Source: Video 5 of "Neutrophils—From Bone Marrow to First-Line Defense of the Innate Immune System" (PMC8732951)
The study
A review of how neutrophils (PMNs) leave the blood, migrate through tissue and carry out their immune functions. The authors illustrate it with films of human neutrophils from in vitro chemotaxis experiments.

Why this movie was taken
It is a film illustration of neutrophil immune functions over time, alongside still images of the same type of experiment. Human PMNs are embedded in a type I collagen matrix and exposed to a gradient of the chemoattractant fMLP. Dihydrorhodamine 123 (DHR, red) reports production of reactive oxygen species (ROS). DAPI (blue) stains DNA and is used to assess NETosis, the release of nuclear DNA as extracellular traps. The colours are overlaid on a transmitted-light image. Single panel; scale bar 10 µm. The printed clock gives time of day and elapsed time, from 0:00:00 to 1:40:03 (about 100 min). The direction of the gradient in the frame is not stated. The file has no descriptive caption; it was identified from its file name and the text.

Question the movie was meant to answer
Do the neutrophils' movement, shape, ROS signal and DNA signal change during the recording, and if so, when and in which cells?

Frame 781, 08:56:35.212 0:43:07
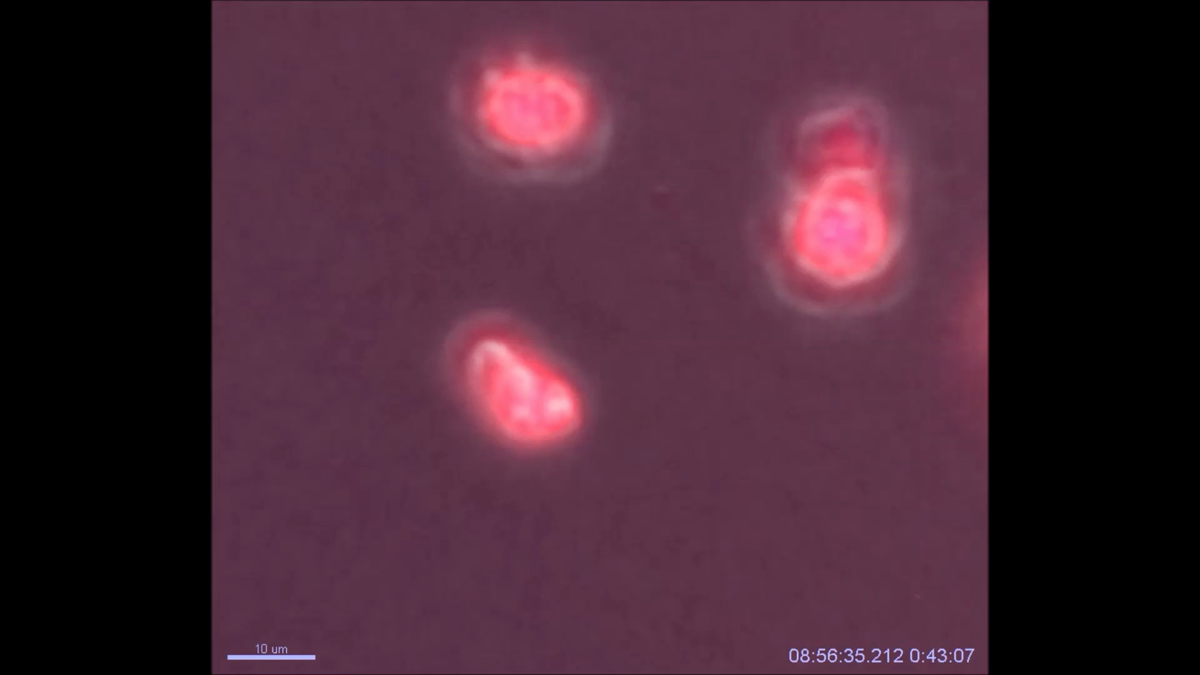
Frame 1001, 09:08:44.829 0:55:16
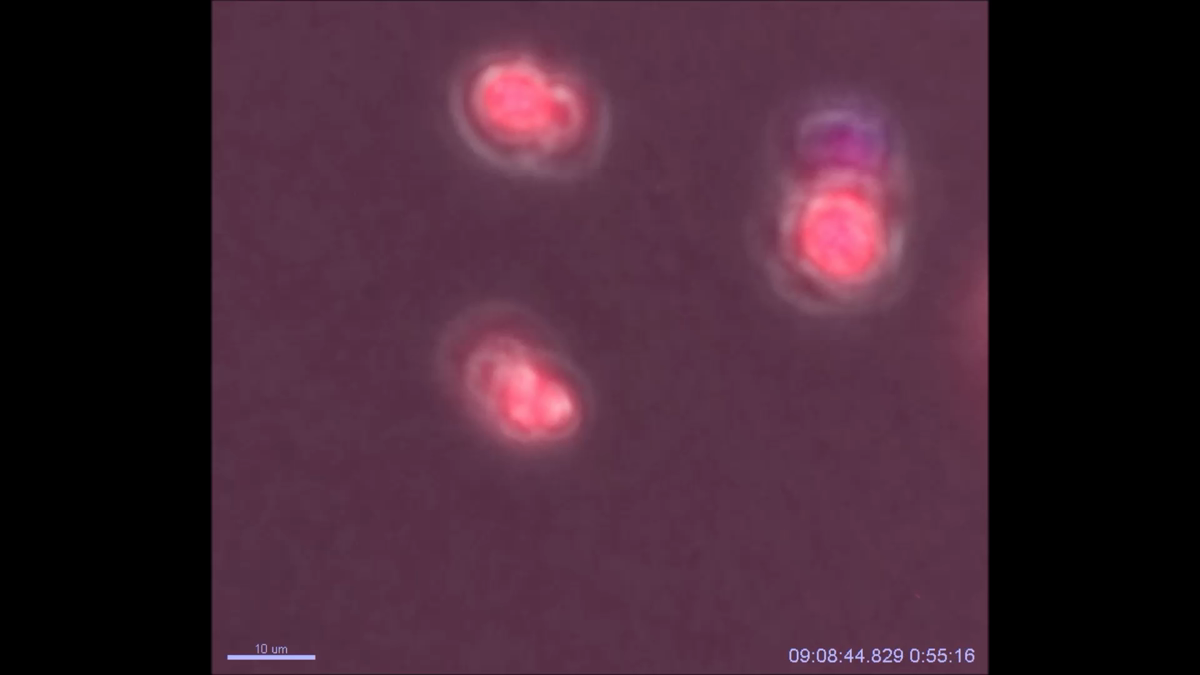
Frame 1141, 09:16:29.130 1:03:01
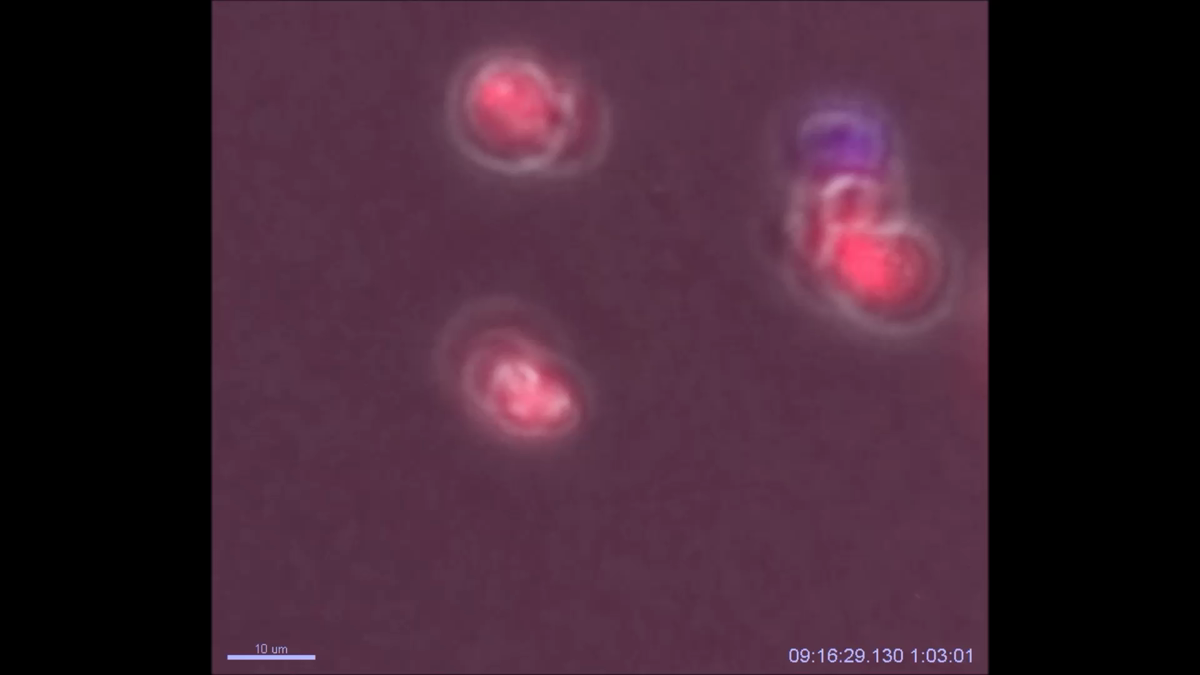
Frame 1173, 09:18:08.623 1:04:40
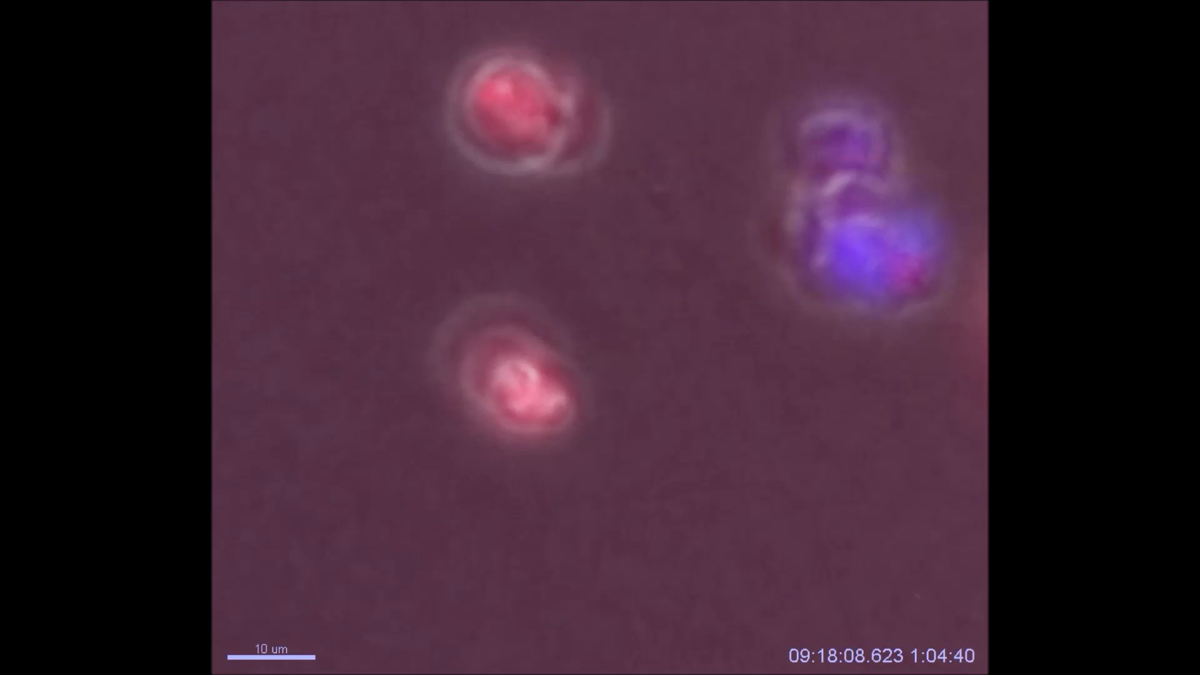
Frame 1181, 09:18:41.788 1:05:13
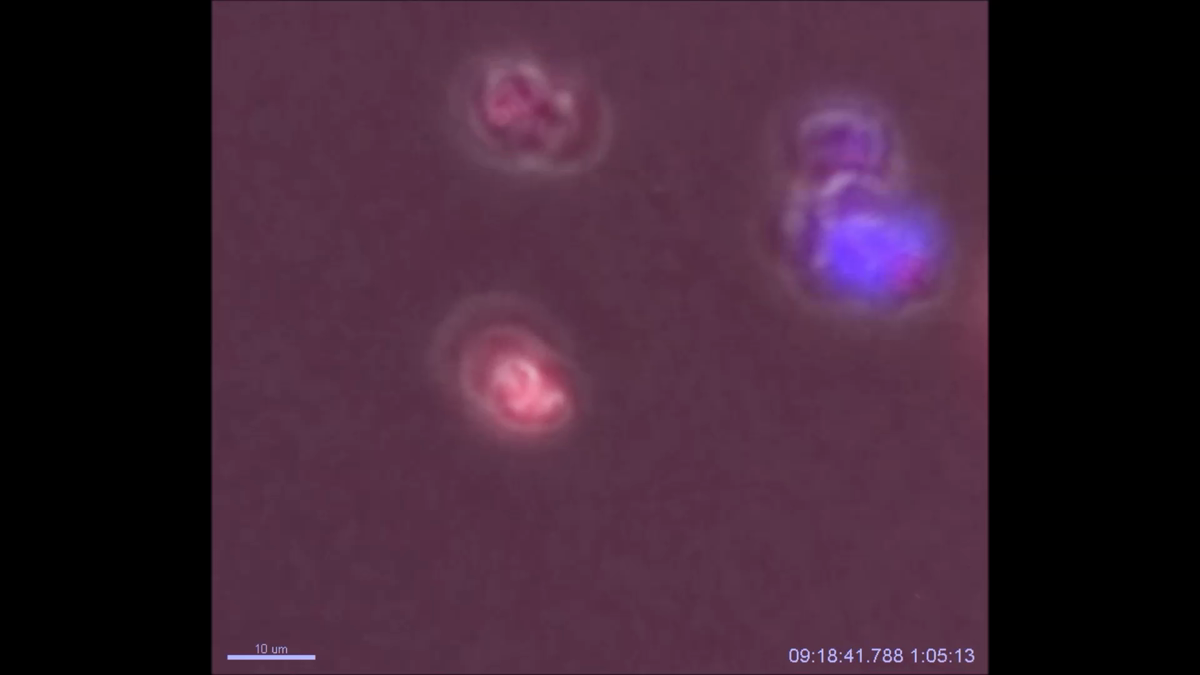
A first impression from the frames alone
The upper body of the pair stays DNA-poor for almost an hour after emptying, while its partner has the largest DNA area: possible nucleus-free body or two nuclei in one remnant. Seen: the upper body loses DHR at 43:07 as a separate compartment, but its DAPI remains dim and diffuse to 1:40:03. The lower remnant's DNA covers about 17 × 13 µm, against about 11 to 12 µm across for the middle cell. Notes 2 and 12 record that outlines merged when the fifth neutrophil climbed onto the spread cell and that the upper body was later out of focus. Established: neutrophils from one donor carry the same DNA amount, and nucleus-free neutrophil cytoplasts are known. Inference: the upper body may be a cytoplast or large fragment, or its nucleus may lie over or within the lower remnant. Defocus or poorly accessible chromatin are the ordinary explanations and remain likely.

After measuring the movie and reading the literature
Emptied upper cell body holds slowly staining DNA
In the one touching pair filmed, the body that lost its dye first contained DNA that lit up slowly and weakly over the next hour, so it is not shown to be nucleus-free; 13 of 27 hand-chosen bodies in another film from the same paper were as dim or dimmer at the same delay.

What cannot be tested comes first: the film is a clipped colour overlay, so DNA content, depth and dye access were not measurable. The event is one pair in one movie.

A neutrophil climbs onto a spread neighbour, and by about 37 min the pair is two round bodies. The first half of the observation stands. At 43:07 the upper body loses half its DHR signal in one time step while the lower centre barely changes. The lower body bulges, loses DHR and releases DNA at about 64 min. Its final DNA patch is two to three times the areas of the two single cells.

The nucleus-free reading does not stand for this body. After it empties, a blue focus 6-7 µm across grows inside it, near the centre of the DHR loss. The smoothed peak rises from 13 to 68 before the lower DNA appears. The lower halo later adds at most 10 grey levels, and the focus reaches about 108, still rising. The upper body therefore contains some DNA. Its integral is at most a quarter to a third of the single cells', so a partial nucleus remains possible.

Video 2 shows that weak staining after DHR loss is common in that film, with qualifications. At 57 min after loss, 13 of 27 hand-chosen bodies had under 34% of the median peak DAPI integral, but only 3 of 10 with abrupt loss did. Only one body clearly combined prompt onset with slow rise; most others started late. At least one weak body was sharply focused beside a bright neighbour. DNA areas ranged from 12 to 284 µm² in 26 of 27 sites, so a large area does not show two nuclei.

My best account, at about 65%, is two neutrophils dying differently: the upper permeabilised without explosive release, the lower as a NET. The cause of slow staining is inferred, as is cell identity. A fragment above, with most DNA below, keeps about 20%. Two measurements stay unexplained: the lower faint blue falls as the upper rises, and the upper body loses sharpness after 43 min.

Figure 7, now fully opened, shows this field in separate channels with the dim upper DAPI, uncommented. The nearest opened paper, PMC5529471, already separates dye-positive neutrophils that do not expel DNA from those releasing NETs. What is left is one side-by-side example. Unsaturated z-stacks and a detergent endpoint would settle it.

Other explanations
1. Cytoplast without a nucleus: about 3%. Against: its own DAPI focus before the neighbour's burst and above halo. For: low integral only.
2. Large fragment with a minor share of DNA, the rest in or under the lower body (two nuclei, or most of them, in one remnant): about 20%. For: low integral, largest lower area, ambiguous overlap at frames 165-633, faint rim in the DHR loss map below the lower body. Against: one onset wave in the lower body; DNA areas of bodies read as single cells in Video 2 run from 12 to 284 µm² in 26 of 27 sites (one measured zero), so a twofold area is no count of nuclei.
3. Defocus alone: about 5%. It should roughly preserve the wide-area integral, which is still low (inference). Upper phase gradients at the end (3.2) are not worse than lower (2.3) or middle (2.3), but the top cell is sharper (4.1), and upper sharpness dropped from 5.5 at frame 773 to 3.0 at 1001. Defocus may contribute.
4. Glare from the lower NET: about 1% as main cause; at most 10 grey levels at the focus.
5. DNA leaking from the lower body before 63 min: about 3%. Lower faint blue fell (smoothed peak 43 to 24) while the upper rose; unexplained. The upper focus stays in place and no moving bridge is seen.
Remaining 3%: other.

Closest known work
Nearest opened: PMC5529471 (passages). Live imaging shows some neutrophils becoming permeable and DNA-dye positive without expelling DNA, while others release NETs. Same dichotomy; stimulus is S. aureus or its toxins, not fMLP in collagen. Left as new: only one touching pair in an fMLP collagen film in which the two fates seem to occur side by side, plus the slow staining, whose cause is untested.
PMC8589351 (the original chemotaxis study, passages): same DHR and DAPI assay, 30 s interval; says all migrating cells initiated NETosis and that ROS and NETosis are not directly linked in sequence. No pair in the passages read.
PMC6138659 (passages): chromatin swelling ruptures the membrane; fits the lower burst, does not treat slow staining in the passages read.
PMC13105093 (preprint, passages): intact anuclear neutrophil cytoplasts after vital NETosis; this body is emptied and contains DNA.
PMC13419584: search opening only, not opened.

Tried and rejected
Halo from the lower NET: subtracted with profiles from its bottom and left; small. Two-wave DNA release below: one wave found, though the clipped blue and 50 s sampling could hide a second. Defocus as sole cause: not sufficient by wide-area integral. DNA area as a count of nuclei: too variable in Video 2.

Measurements against my reading: the upper integral is at most 26-34% of clipped neighbours; 14 of 27 Video 2 bodies, and 7 of 10 with abrupt loss, do not meet the 34% cut at 57 min; only one body matches prompt onset plus slow rise; the lower faint blue falls while the upper rises; upper sharpness falls after 43 min.

Limits: Video 2 sites were hand-chosen, DHR loss uses a display threshold, movement affects early values, and two sites give impossible negative delays of 86-94 min. The earlier count of weak peaks was 3 of 27 in the window of; a check gives 4 of 27 with a tighter window, one of them unreliable because a neighbour's area was excluded.

